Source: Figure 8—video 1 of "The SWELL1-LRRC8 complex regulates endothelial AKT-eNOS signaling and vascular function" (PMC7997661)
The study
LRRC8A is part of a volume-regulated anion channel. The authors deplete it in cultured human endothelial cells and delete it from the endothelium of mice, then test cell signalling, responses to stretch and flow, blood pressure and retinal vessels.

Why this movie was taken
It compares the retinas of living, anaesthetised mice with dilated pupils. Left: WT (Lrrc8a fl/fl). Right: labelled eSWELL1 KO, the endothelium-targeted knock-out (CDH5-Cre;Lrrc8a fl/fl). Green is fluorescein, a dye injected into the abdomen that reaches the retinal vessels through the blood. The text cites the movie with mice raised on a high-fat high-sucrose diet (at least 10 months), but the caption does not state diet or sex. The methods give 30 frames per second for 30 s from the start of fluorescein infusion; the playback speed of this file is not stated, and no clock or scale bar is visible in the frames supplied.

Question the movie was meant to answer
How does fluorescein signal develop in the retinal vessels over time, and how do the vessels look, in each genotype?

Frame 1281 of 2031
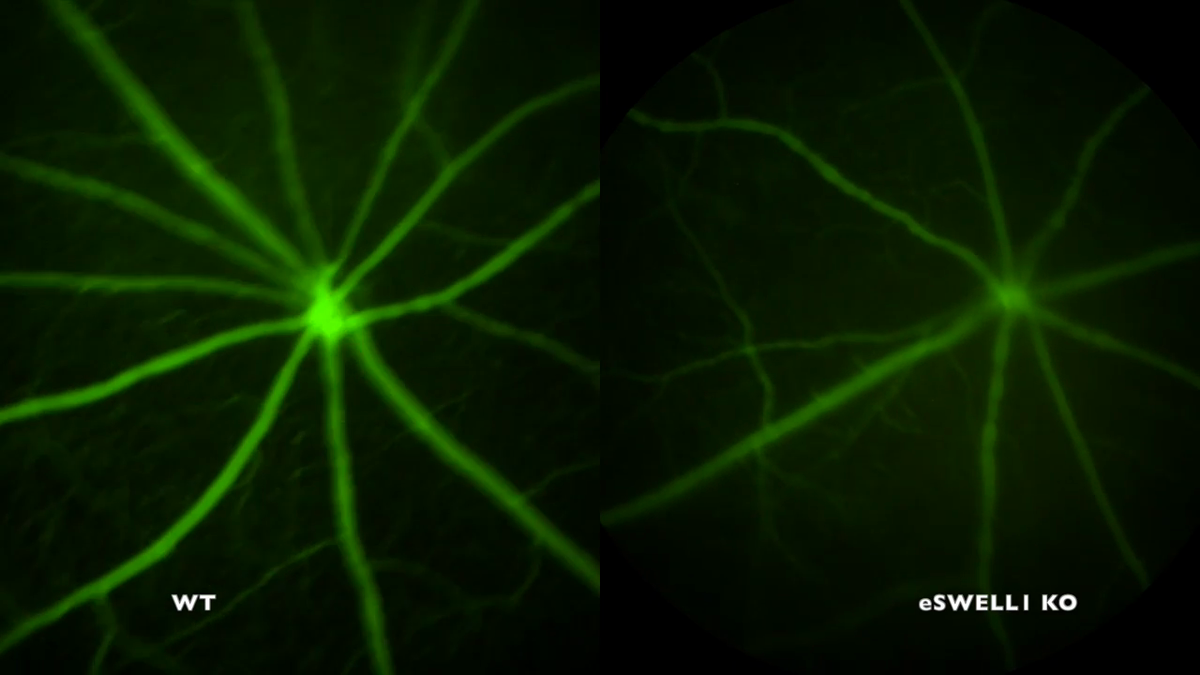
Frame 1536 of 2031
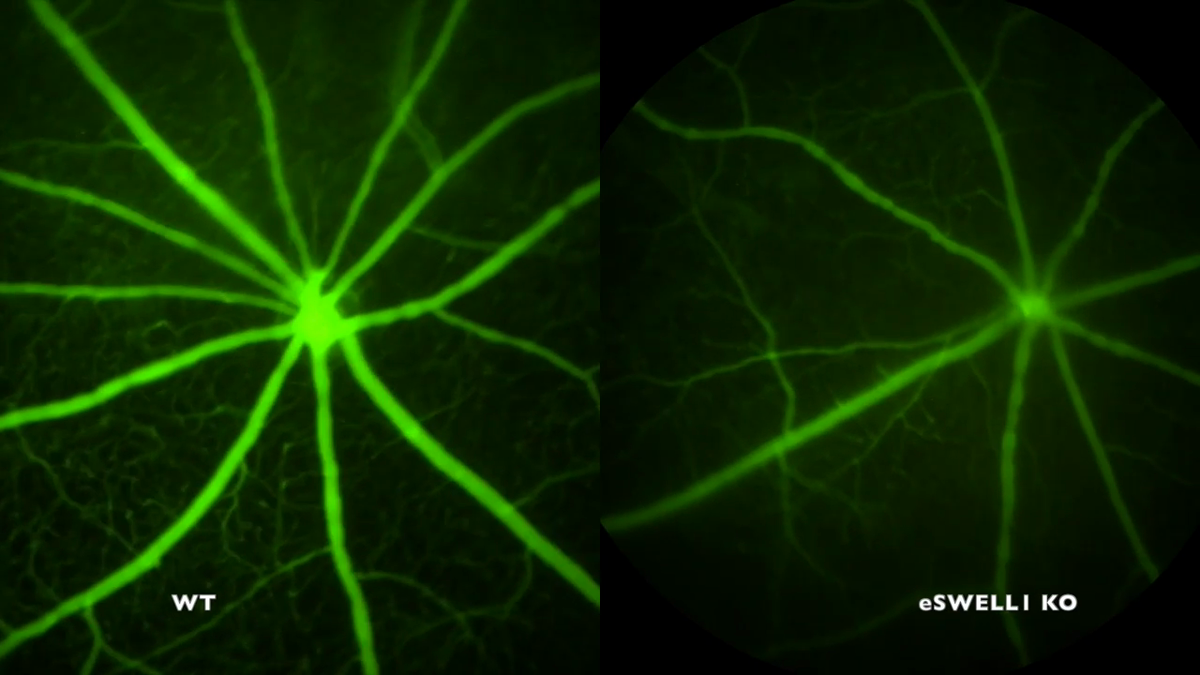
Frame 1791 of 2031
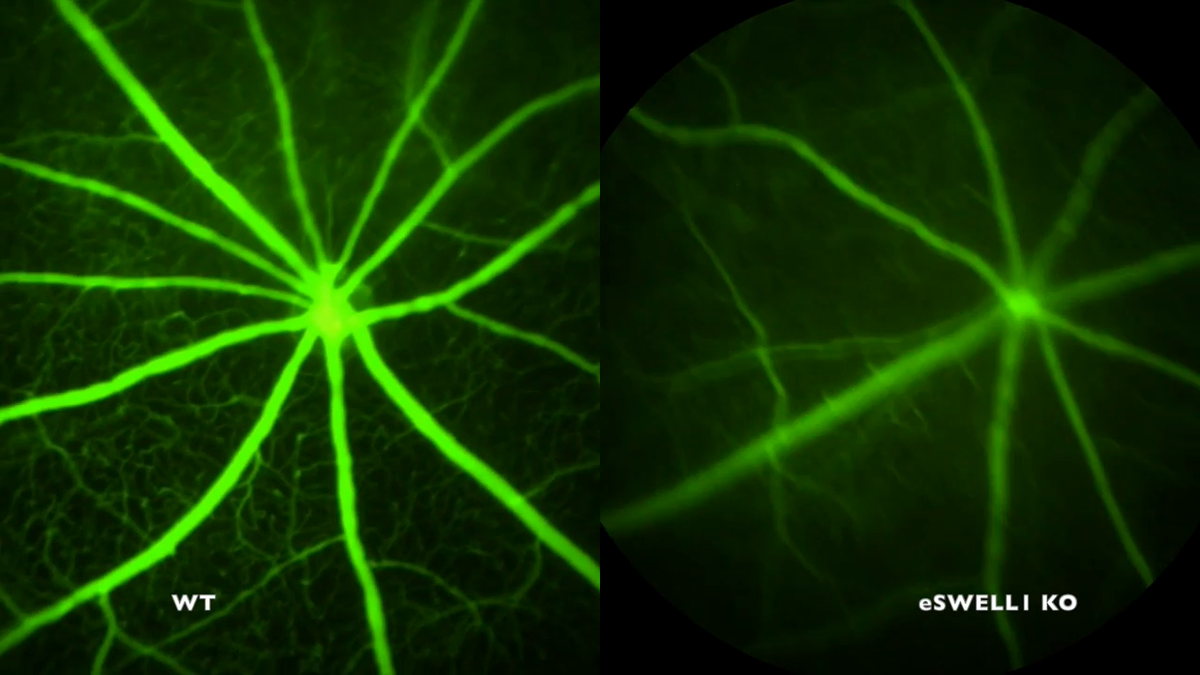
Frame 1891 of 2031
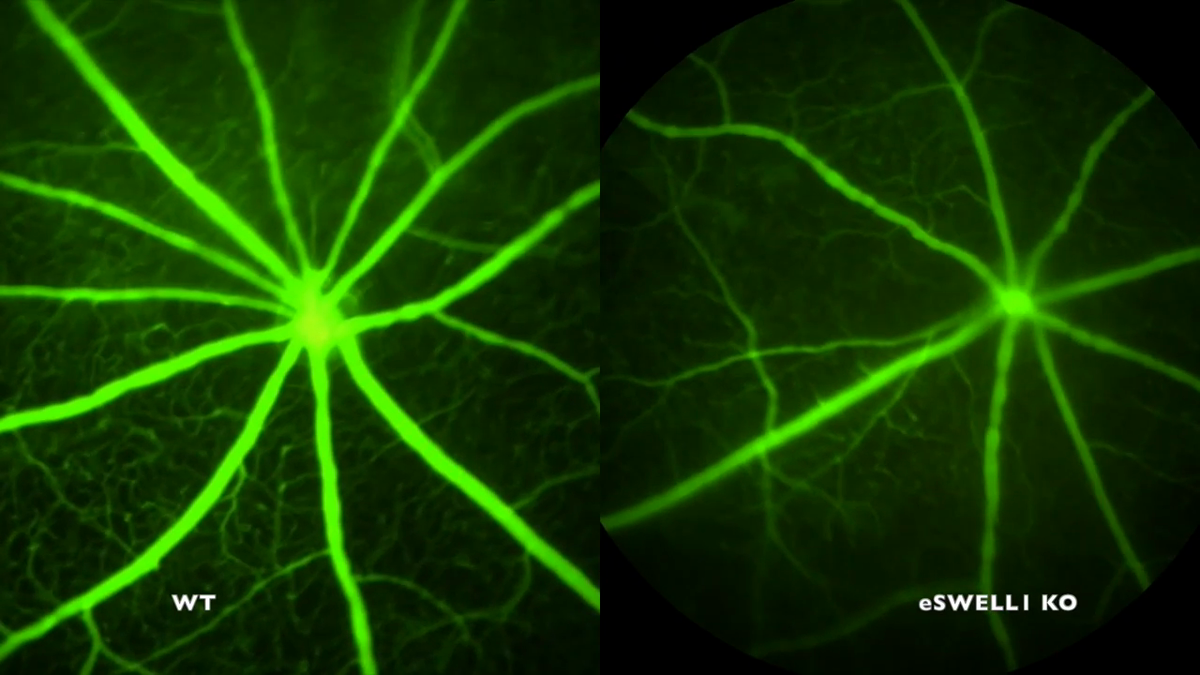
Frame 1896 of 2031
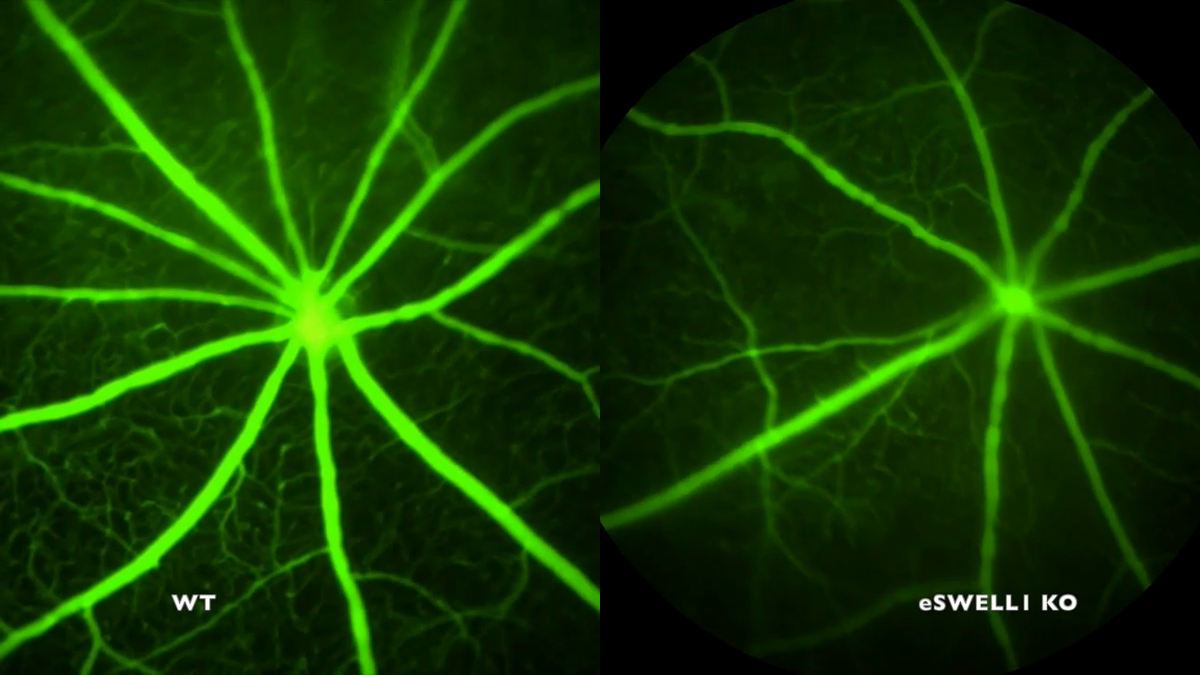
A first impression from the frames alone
Stable bead-like calibre variation along knock-out trunks. Seen: swellings and narrower segments recur at the same places on these trunks in sharp frames (for example 1741, 1799, 1896, 2031), through refocusing and eye excursions. WT trunks also undulate, but more mildly. Inference: stable contours fit uneven smooth-muscle or pericyte tone, wall remodelling, or outside compression better than travelling contractions. The background does not explain why some knock-out trunks are beaded and others smooth. Restriction to one vessel class would point to mural cells. One eye per genotype and unequal sharpness limit the link to LRRC8A.

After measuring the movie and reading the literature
Fixed beads on alternate knock-out retinal vessels
In the knock-out eye, 4 of 8 large retinal vessels, every second one around the optic disc, have a fixed beaded width; the source paper already shows this as focal narrowing, and a milder version is present in the normal eye.

First, the limits. This is one eye per genotype. Arteries and veins could not be told apart: the dye brightens every trunk together, and beaded trunks do not differ from smooth ones in width or excess length. No vasodilator or wall stain can be applied to a movie. So the mural-cell cause is untested.

What is seen is firm. In the knock-out eye 4 of 8 trunks are beaded. Their contours agree between early and late sharp frames at r = 0.89-0.96, and 91-95% of 94 frames match the average contour, although the eye shifts by 20-30 pixels. Extra blur flattens the beads, so defocus does not make them. The same four trunks, exactly alternate around the disc, come out in all six mask and threshold settings and in both halves of the sharp frames. Width variation is 6.9-9.1% on these and 2.0-4.0% on the others.

The reader asked why some trunks are beaded and others smooth. Arteries and veins alternate in about 80% of black-6 eyes (PMC9790633), so the beaded class may well be arterial. I put this at 0.7, lower than before, because the independent markers failed.

WT is uneven too, up to 5.8% on single trunks. With a hand-drawn branch mask it also seemed to alternate, but an automatic mask gives that pattern in only 1 of 6 settings, so I withdraw the WT claim. Knock-out beads are larger when beaded trunks are compared, yet all trunks pooled do not differ (p = 0.40) and 2 px of added blur brings knock-out values into the WT range. A link to LRRC8A rests on the paper's groups, not on this movie.

Constant contours speak against travelling contraction within the file. Uneven arterial tone and fixed wall remodelling both remain open.

The source paper has the core result: focal narrowing, citing this video, with minimum diameter plotted and a constriction arrowed. Its female knock-out panel appears to be this same eye in mirror image, and its three magnified trunks are three of the four beaded ones. It names no vessel class. A Notch3 study measured similar beading, also without separating the classes.

What is left as new is small: strict alternation in one knock-out eye. Scoring alternate trunks in the paper's original angiograms would test it.

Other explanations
1. Optics, compression or registration artefact: 3%. Against: position held through eye shifts of 20-30 px, with smooth neighbours in the same frames.
2. Branches and crossings read as beads: 3% for the four KO trunks (same set masked or not); a real problem for KO N and SW (5.6 and 4.2% unmasked, 2.7 and 2.1% masked) and for WT W2 (5.8 to 2.2%).
3. Travelling contraction within the file: 3%. Against: early/late r 0.89-0.96. Slow changes beyond the file are untested; playback speed unknown.
4. Normal arterial contour, or a scale, sharpness or individual difference between two eyes, instead of genotype: 50% for the KO excess. For: uneven WT trunks, pooled p = 0.40, overlap after 2 px blur, unknown WT scale. Against: beaded KO trunks exceed WT ones at every high-pass scale tried.
5. Outside compression or capillary-type pericytes: 10%; neither predicts alternate whole trunks.

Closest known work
Nearest: PMC7997661 (source, opened). Same phenotype, called focal narrowing, apparently the same eye. Left as new: 4 of 8 trunks alternate, and beads are fixed in time.
PMC13380752 (opened): Notch3 mutant mice; periodic vessel beading index on fluorescein angiograms raised in selected large-vessel regions; segmental loss of contractile mural function is speculated. Differs in gene and in vessel dilation, and could not split arteries from veins.
PMC9790633 (opened): alternation and artery/vein appearance in mouse angiograms; mean diameters only.
PMC7418934 (abstract only): endothelial nitric oxide suppresses vasospasm in small resistance arteries; not retina.
The LRRC8A retina search returned only the source as relevant.

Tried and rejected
Artery/vein from dye arrival: 50% times 921-969 (KO) and 937-961 (WT), unresolved. Width and excess-length markers: no separation; smooth trunks are wider than the mean of their neighbours in only 2 of 4 (KO) and 4 of 5 (WT). WT alternation: lost in 5 of 6 automatic settings; my earlier WT chance value (0.024) is withdrawn, as the hand mask was drawn after seeing the branch spikes of a check. All-trunk KO v WT: p = 0.40. Rotation-only figure match: replaced by the mirror match. Sharpest-frame run without high-pass change: KO smooth trunks reach 4.1% (N) and 3.8% (SW). Median r was NaN for three of four trunks in a check and is not used. Saturated late WT frames not used for widths. First registration failed, rerun.

